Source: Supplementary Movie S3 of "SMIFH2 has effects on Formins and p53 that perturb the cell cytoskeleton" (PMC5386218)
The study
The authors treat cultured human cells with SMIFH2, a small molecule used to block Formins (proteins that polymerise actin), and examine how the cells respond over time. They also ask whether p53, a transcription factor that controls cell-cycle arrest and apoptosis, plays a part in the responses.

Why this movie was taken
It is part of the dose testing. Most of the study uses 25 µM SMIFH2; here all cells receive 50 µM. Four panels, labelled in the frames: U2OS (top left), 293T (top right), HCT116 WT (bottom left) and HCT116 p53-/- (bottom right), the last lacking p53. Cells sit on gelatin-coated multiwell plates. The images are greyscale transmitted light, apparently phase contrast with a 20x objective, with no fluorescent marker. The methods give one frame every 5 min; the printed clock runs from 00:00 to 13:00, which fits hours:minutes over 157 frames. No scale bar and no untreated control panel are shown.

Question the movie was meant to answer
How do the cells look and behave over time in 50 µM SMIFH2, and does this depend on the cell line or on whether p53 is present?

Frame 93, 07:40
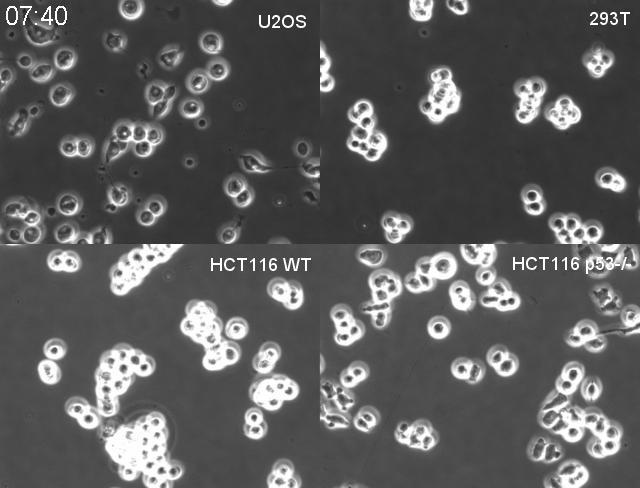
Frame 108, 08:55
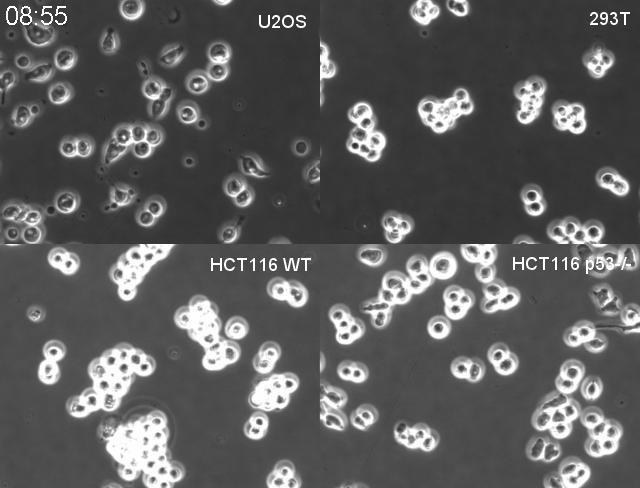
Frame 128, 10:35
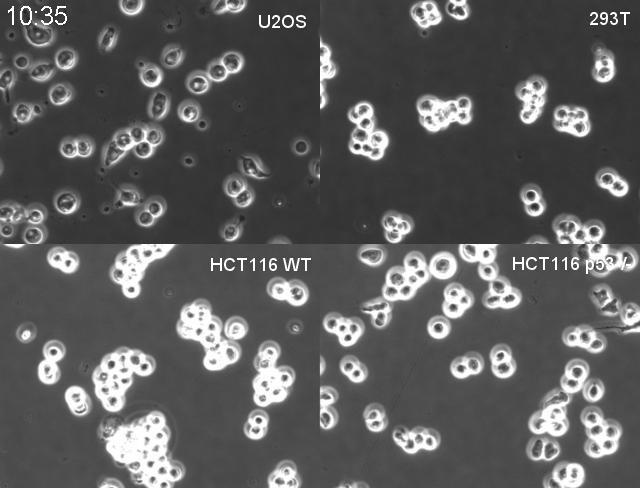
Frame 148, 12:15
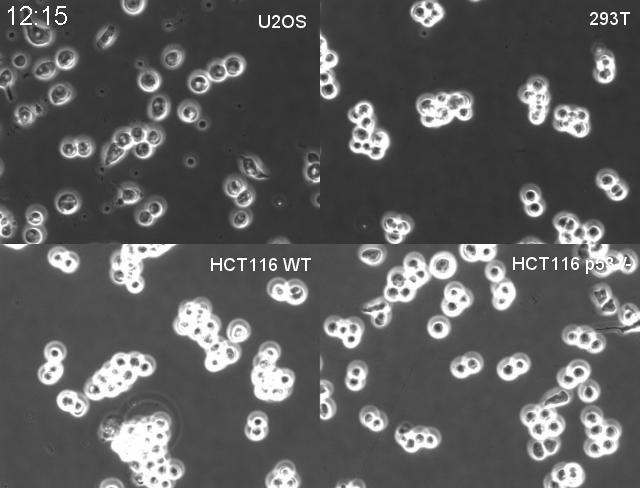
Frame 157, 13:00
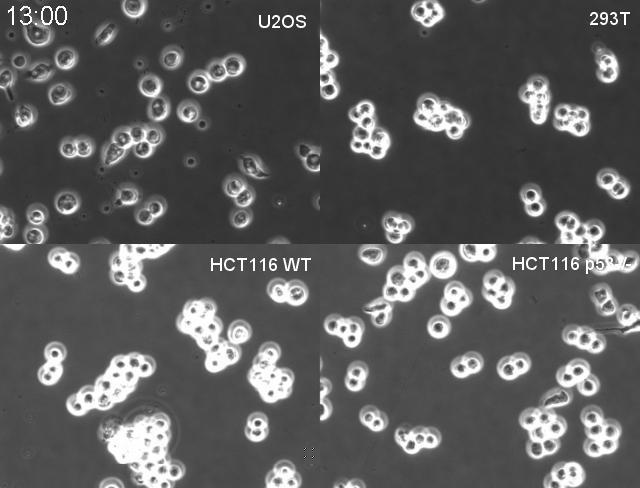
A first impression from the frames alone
One small cell group swings and repacks again and again while close neighbours hardly move. Seen: the group alternates between lying across and standing upright (across at about 07:40, upright by 08:30, across by 08:50, upright by 10:00, across at 10:20-10:45, upright by 11:50), then overlaps, reopens at 12:35 and is compact at 13:00. The large sphere and a compact cluster only a few cell diameters away change far less. The notes favour passive pivoting. Inference: flow across the gelatin should push close neighbours together, so either this group hangs from a single hinge cell and is unusually free, or its cells still make force and repeatedly pull on one another. Residual activity would mean that the still, intact cells are not all dead.

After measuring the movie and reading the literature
Loose cell trio swings about one cell
Late in a toxic drug treatment, one trio of rounded cells swings irregularly about its least mobile cell, probably because the other two have lost their grip on the dish, although its shape also changes somewhat and weak cell activity cannot be ruled out.

The first reader saw a small group of HCT116 p53-/- cells swing while its neighbours stayed still, and asked whether it hangs from one hinge cell or still makes force.

The tests that would decide are missing: no fixed or ATP-depleted groups, no viability marker, and I could not track drifting bodies in this well. One test went partly against the passive reading: the trio is not strictly rigid.

The swinging is real. The cells belonged to a larger cluster that split around frames 90-92. The lower pair's axis then ranges over 126 degrees, typically changing 17 degrees per five minutes, with no period or lasting direction. Image shifts are far too small to explain it. Of 20 hand-picked bodies in three of the four panels, two swing strongly: this trio and a two-cell pair at the left of the same panel. The sphere and trimer named by the reader do move much less.

The fitted pivot lies on the upper cell, which moves least. Its distance to one partner is steady, but the other two separations vary by 11-14%, changing gradually over time and not like reading noise. Tilting out of the plane and slow rounding, both suggested by the images, could do this; so could weak pulling. A triangle of fixed shape still fits to 1.2 pixels, against 4.1 for shuffled frames, but a cohesive, flexible trio would also beat that shuffle.

The pair is the better guide. It was almost still for 6.5 hours, then turned through 156 degrees in steps of the same size while its separation stayed within 5%. So large swinging needs no visible pulling between cells. It is one pair, and torque at its attachment to the dish is untested.

I therefore favour loss of footing and mostly passive pivoting, about 70%. Residual activity is about 15%; the drug is near its in vitro half-inhibiting dose for myosin 2A, which weakens it without removing it. The driver is unknown. The trio and pair do not swing together, which disfavours one shared current, but local flow, stage movement and thermal motion remain open; my thermal estimate spans the observed value only because the scale is uncertain.

The paper uses the movie for p53-independent death and does not mention swinging; none of its six figures shows this experiment. Passive rotation that reveals patchy adhesion is known from rolling cells. What remains is one more instance, in one trio and one pair. It does not show that the cells are alive or dead, and it shows no p53 effect.

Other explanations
1. Residual cell activity (pulling between cells, or torque at H): about 15%. For: H-R and L-R change, correlated over time. Against: H-L is steady, no directed turning, and the pair swings equally without length change. An imposed 25% H-L oscillation raises the residual from 1.20 to 1.55, a 10% one only to 1.24; the test was not run on H-R or L-R, which do vary by more than 10%. SMIFH2 inhibits myosin 2A with IC50 about 50 uM in vitro: weakens contractility, does not remove it.
2. One current pushing all groups alike: about 8%. Trio versus pair: levels -0.06 (p 0.72), steps 0.13 (p 0.38); step sizes uncorrelated with nine other bodies. Exceptions: trimer x-step -0.49 (p 0.001, touching the trio, one of many tests); 293T_444 y-step 0.42, a different well. WT floating bodies drift one way. The direct test in this well found no tracks, though specks are visible; alternating or local flow stays open.
3. True repacking: about 5%. The same triangle handedness in 58 of 58 readable frames and a low residual at 149-157 (1.04) argue against, but identities through 143-148 are unproved.
4. Jitter or splicing: about 1%.

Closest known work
Nearest opened: PMC5349612 (passages): rotation of passively rolling HL-60 cells reveals patchy adhesion. Same: turning read as passive and set by local attachment. Differs: single cells, imposed shear, selectin surface, seconds; here a drug-rounded trio and a pair, no imposed flow, hours.
PMC5386218 (source, passages opened): same movie, death only.
PMC8121067 (passages): SMIFH2 inhibits myosin 2A, IC50 about 50 uM; bears on the active rival, no cluster swinging in the passages read.
Not opened (search openings only): PMC9943890, active collective rotation of T84 colonies; PMC10165398, adhesion loss and rounding.
What is left as new: only this instance. Five searches found no paper on such swinging, which is weak evidence of absence.

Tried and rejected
My first claim that the trio is 'nearly rigid': weakened, because H-R and L-R vary 11-14% with time correlation and the shuffle is a lenient null. Blob orientation of near-round masks: axis flips, replaced by nuclei and image rotation. First dark-spot detector: false spots. Periodicity: none (p = 0.53). Trio angle versus a WT-well floating body: level -0.30 (p 0.023), but the series include static residue, are autocorrelated and from another well; steps -0.06 (p 0.68). Debris tracking in the p53-/- panel: 0 tracks, with 3 found in WT.

